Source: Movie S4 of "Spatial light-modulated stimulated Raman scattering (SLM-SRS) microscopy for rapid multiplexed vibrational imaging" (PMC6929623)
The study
The authors build a label-free microscope that detects chemicals by their molecular vibrations, using shaped laser pulses to image several chemicals in quick alternation. They test it on plastic beads, live cultured cells and a living plant root.

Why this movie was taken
It is the in vivo demonstration. 5% DMSO, a common solvent, is applied directly to an intact root of a 3-day-old Arabidopsis thaliana seedling. No dyes or fluorescent markers are used; each colour is the vibrational signal of one chemical: DMSO cyan, cellulose green, protein red (colour key from the matching paper figure). The movie is a single 3D rendering of the merged channels, seen in perspective. There are 13 frames, one 3D stack every 5 min, from 0 to 60 min (clock printed top right). The imaged field is 100 x 100 µm; the caption gives a 20 µm scale bar, but none is visible in the first and last frames.

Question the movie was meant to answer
How is DMSO distributed in the root over time after it is applied, and do the cellulose and protein signals change or not?

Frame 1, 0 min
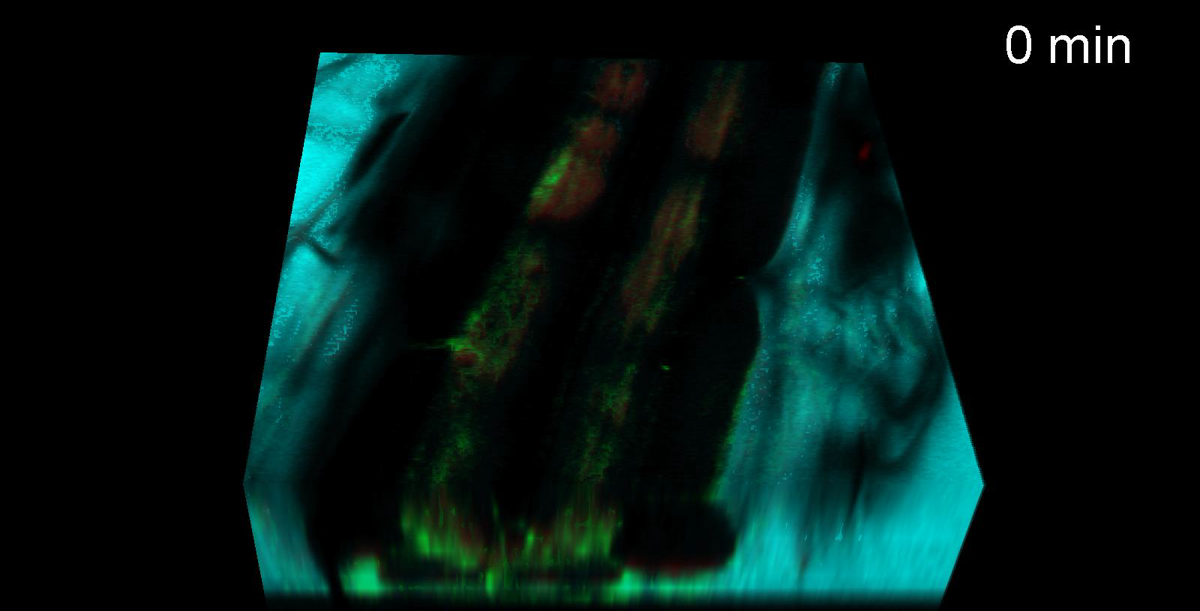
This is a living Arabidopsis root: long files of cells, each cell wrapped in a cellulose wall and lined by a plasma membrane, with protein-rich cytoplasm that in larger cells is probably pressed thin around a watery vacuole. Walls are porous, so water and small solutes can move along them (the apoplast), whereas entry into a cell means crossing the plasma membrane, and entry into the vacuole means crossing the tonoplast too. DMSO is small and, as known from other work, crosses membranes passively without a transporter. The experiment asks how fast it gets in, where it collects, and whether cellulose and protein signals hold steady meanwhile.

At 0 min DMSO fills most of both flanks but not the centre. The bright flanks are probably not just medium: dark, wall-like lines divide them into long compartments, and one continues outward from an end wall between two inner cells. The outer cell layers have therefore probably taken up DMSO already, although a few flank compartments are still dark. The signal drops sharply at the edge of large, rounded, nearly empty cells, where a thin cellulose line marks the wall; these are probably vacuolated endodermis or inner cortex cells. Further in, protein and cellulose run in two broken files along the root axis. Their weak DMSO-channel signal may be native C-H vibrations rather than solvent, and signal weakens with depth.

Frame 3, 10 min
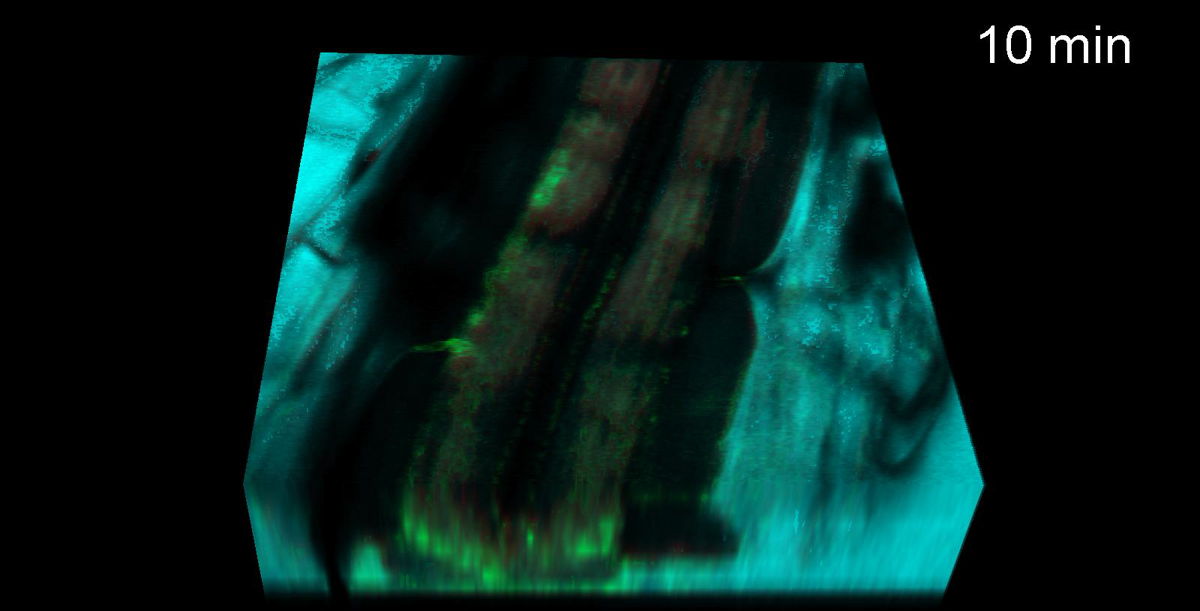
DMSO is moving from the outside inward. By 5 min a dark compartment on the near flank has filled nearly to the level of its surroundings, and by 10 min one on the far flank is filling too. The large rounded cells further in lag behind: by 10 min the one on the near flank has only about a sixth of the signal just outside it, as expected if its plasma membrane and tonoplast, or a barrier in its wall, slow the solvent. In the cut face its dark space also becomes shallower from below. The flank beside it changes much less from 5 to 10 min and its walls stay in place, so this is better explained by DMSO advancing into the cell than by the root shifting.

The inner files gain early as well, their DMSO signal more than doubling by 10 min. Protein signal spreads through the same files at the same time, and beaded cellulose lines appear between them. That much new protein or wall in ten minutes is unlikely, so overlap with DMSO's C-H vibrations is the better explanation for the spread. The rounded cells still bulge on either side of their end walls, so they have not visibly lost turgor.

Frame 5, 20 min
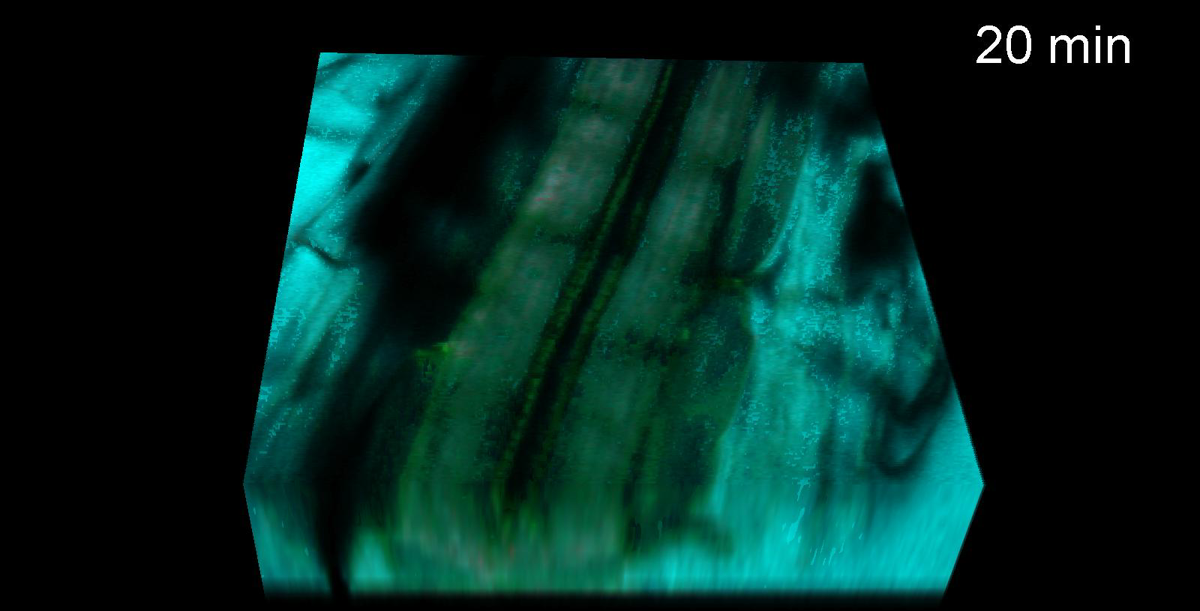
DMSO keeps entering at a steady pace. Its signal rises by similar steps to 15 and to 20 min in the inner files, and somewhat faster in the rounded cell on the near flank, which reaches about two fifths of the level just outside it. The DMSO-rich flank has nearly stopped changing, so supply from outside is unlikely to be the limit; passage through membranes or a wall barrier fits better. The matching rounded cell on the far flank also gains a faint signal, while the band beyond it stays dark.

The abrupt change at 20 min is in the other two signals. Cellulose roughly triples and protein falls to less than half across the imaged tissue within one 5-min interval, with no jump in DMSO and no movement of the flank structures. Cells cannot build wall or lose protein so uniformly in that time, so a change in how the channels were separated or displayed is most likely. Amounts before and after cannot be compared.

The remaining protein now outlines round dark gaps about 2 µm wide in the inner files, perhaps small vacuoles or other organelles. Between the files, paired beaded cellulose lines clearly flank a dark channel; they are probably the ribbed secondary walls of a xylem vessel, whose lumen shows little DMSO. The near-flank rounded cell keeps its bulging outline, so no plasmolysis or collapse is evident.

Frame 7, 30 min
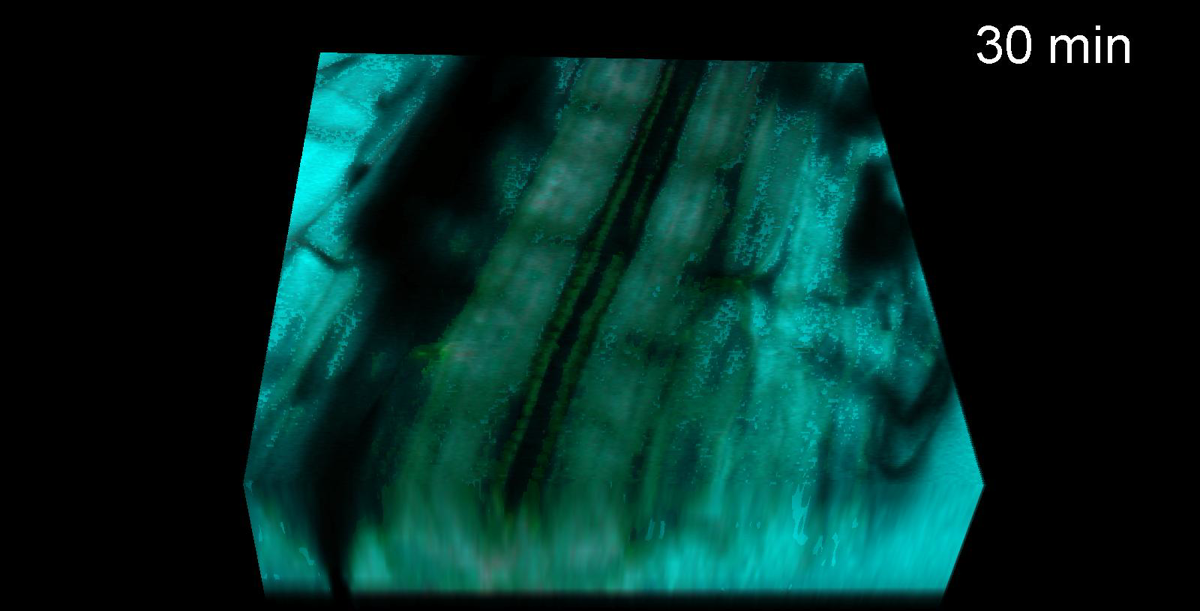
DMSO keeps moving into the root, and its gradient across the near-flank rounded cell is flattening. This cell gains signal in equal steps at 25 and 30 min, to a little over half the level just outside it, so its once sharp border fades along much of its length. That is expected as a permeable solute approaches equal concentration on both sides of a membrane. The lost contrast is not evidence of collapse, but it makes turgor harder to judge here.

The inner files gain by about a third over these ten minutes. The rounded cell on the far flank gains too, more faintly, so DMSO enters from both sides; only the band beyond that cell stays dark.

The ribbed vessel walls are sharper and their lumen is still dark, even with DMSO in the cells alongside. Dilution by xylem water is a weak explanation, because a lumen only micrometres wide should exchange quickly with its neighbours; trapped gas or optical loss at the thick ribs is more likely. Cellulose ribs and end walls keep their positions, which argues against gross wall disruption. The protein patches look paler only because more DMSO overlies them; their own signal holds steady. Diffuse cellulose signal slips by about a fifth, too small and uniform to read as wall loss.

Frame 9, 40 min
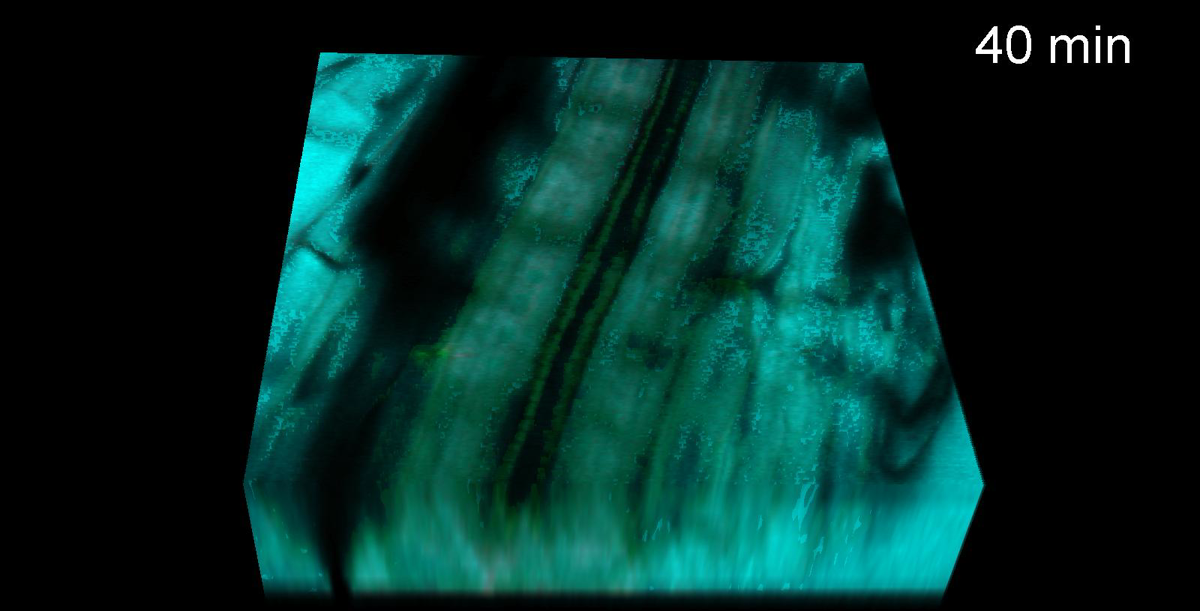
DMSO entry is slowing as the tissue approaches a plateau. The inner files gain only about a tenth more signal from 30 to 40 min, nearly all of it by 35 min. On the near flank, one rounded cell holds its level, while the one beyond the end wall still creeps up to about two thirds of the signal outside it. That fits passive entry, where net flux falls as the concentration difference across the membranes shrinks.

The far-flank band and the vessel lumen remain dark. A small solute diffuses tens of micrometres through water in seconds, so delayed arrival alone is a poor explanation after 40 min, especially for the band, since the cell on its inner side has gained DMSO. Trapped air or signal loss from scattering is more likely there.

The vessel ribs blur at 35 min and sharpen again by 40 min, probably through a focal wobble rather than wall change. Ribs and end walls keep their layout, and protein patches remain faint but in place, with no visible plasmolysis.

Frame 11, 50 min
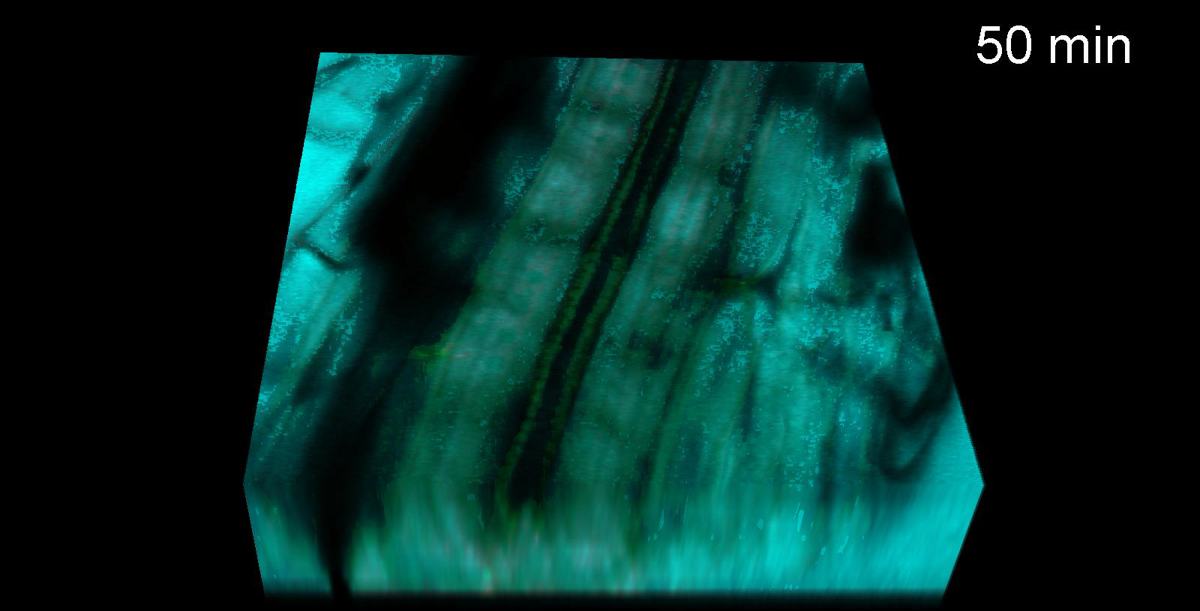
DMSO distribution is now essentially steady: the inner files and near-flank rounded cells brighten by about 5% at 45 min and fall back by 50 min, a flicker too small to count as uptake or efflux. The vessel ribs blur in that same brighter stack and sharpen in the next, so the flicker is probably optical. This supports the plateau, with passive entry and exit probably close to balance across the permeable membranes, though signal strength alone cannot prove equal concentrations.

The far-flank dark band lies between DMSO-rich compartments and the inner tissue, and it lacks protein and cellulose signal as well as DMSO. That favours scattering or a gas-filled space over a true lack of DMSO. The vessel differs: its cellulose ribs remain detectable around a dark lumen, so low DMSO there is more plausible, although local optical loss is still possible.

Ribs, end walls and rounded cell ends keep their layout, with no visible plasmolysis. Protein patches also persist around the same small round gaps, showing no progressive loss over this interval.

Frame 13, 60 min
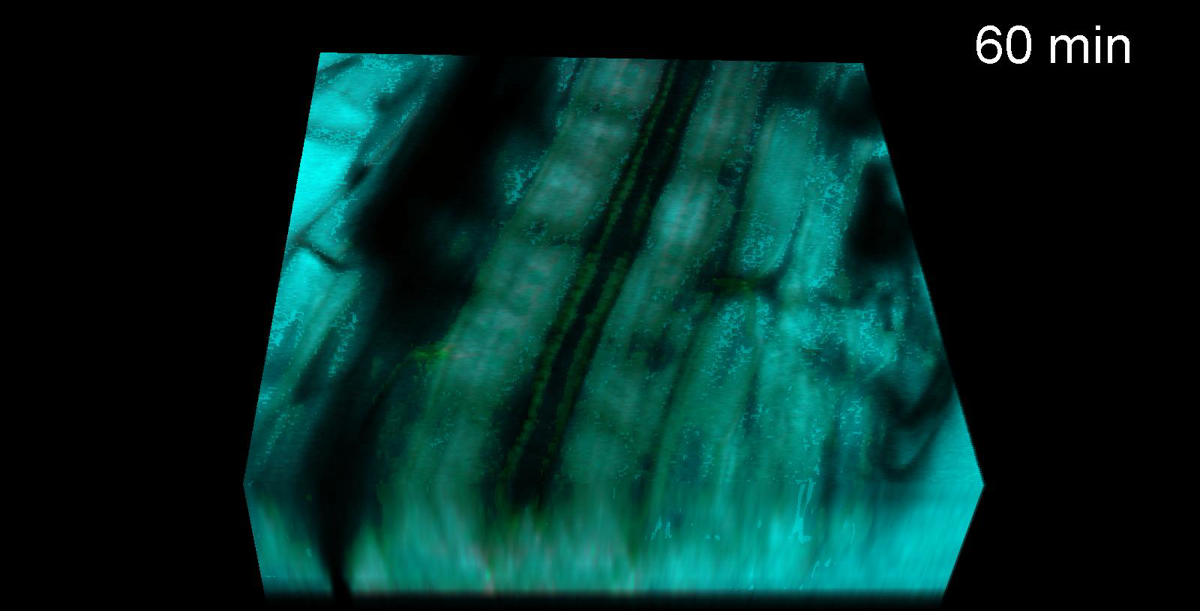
The root stays at its DMSO plateau through 60 min. The inner files change by only a few percent, no more than the flicker between neighbouring stacks, consistent with passive entry and exit nearly balancing; the slower near-flank rounded cell may still be creeping up. Across the movie, the inner files and rounded cells reached half of their final gain at about 15 to 20 min and about three quarters or more by 30 min, in a smooth rise that slowed toward 40 min.

The vessel's cellulose ribs soften at 55 min and return by 60 min, so this is probably focus rather than wall loss. Ribs, end walls and the rounded cell ends hold their layout, and faint protein patches persist in the inner files at a steady level. The root therefore shows no gross structural damage. Protein shows no progressive loss since 20 min, but the step in both the protein and cellulose signals between 15 and 20 min and their overlap with DMSO prevent judging whether either amount changed from the start, and viability was not tested.

The vessel lumen is still dark, with only a small fraction of the signal in the cells beside it; trapped gas or optical loss at the ribs remains the likelier cause.

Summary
An Arabidopsis root is built of walled, vacuolated cells. Porous walls carry small solutes between cells, while entry into a cell means crossing the plasma membrane. DMSO needs no transporter, as known from other work, so it should move down its gradient until entry and exit balance. At 0 min it fills most of both flanks, probably including outer cell layers, and stops sharply at large rounded cells that are probably endodermis or inner cortex. Remaining dark flank compartments fill within 5 to 15 min. The rounded cells and inner files then gain DMSO smoothly, reaching half of their final gain at about 15 to 20 min and slowing to a near plateau by about 40 min. A narrow channel with beaded cellulose walls, probably a xylem vessel, is faintly visible from 5 to 10 min, clear by 20 min, and stays dark inside. Walls and cell outlines keep their layout, with no visible plasmolysis. Between 15 and 20 min cellulose signal jumps and protein signal drops across the tissue without any jump in DMSO, most likely a change in channel separation or display.

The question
The movie answers this partly. DMSO distribution is the clearer half: it moves from the flanks to the inner tissue on both sides over about 40 min and is then nearly steady. The dark far-flank band and vessel lumen cannot be read as DMSO-free. Cellulose and protein are less clear. From 20 to 60 min the protein signal is steady, the ribs and end walls persist, and the diffuse cellulose signal slips by roughly a quarter. Before that, protein signal appears to rise together with DMSO, probably through spectral overlap, and both signals then step at 20 min. Without calibration or an untreated root, constant amounts across the whole hour cannot be shown.

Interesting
1. DMSO takes tens of minutes to fill the inner tissue, whereas free diffusion across 100 µm takes seconds. The near flank's signal is nearly constant from 10 min on, so slow mixing of the medium is an unlikely cause; the sharp step at the rounded cells points to their membranes or an endodermal wall barrier. In mint shoot tips, 15% DMSO was seen across several layers by about 10 min (PMC10304857). I am confident of the delay, less of its cause. Faster imaging in wild type and in Casparian strip or suberin mutants, with a layer marker, would test this.

2. The rounded cells show no visible plasmolysis, although 5% DMSO is roughly 0.7 M, enough to plasmolyse many root cells if it could not enter. Rapid membrane passage may explain this, but brief shrinkage could be missed: some rice cells in 15% DMSO plasmolyse within 70 s and have recovered by 210 s, while others do not respond (PMC8003852), and stacks here are 5 min apart. Equimolar mannitol, a plasma membrane reporter and second-scale imaging would test it.

3. The probable vessel's lumen stays dark beside DMSO-bearing cells. It could hold gas, exclude DMSO or lose signal optically at the ribs. The darkness is clear, the cause uncertain. Imaging water and DMSO together, with a xylem marker, would separate these.

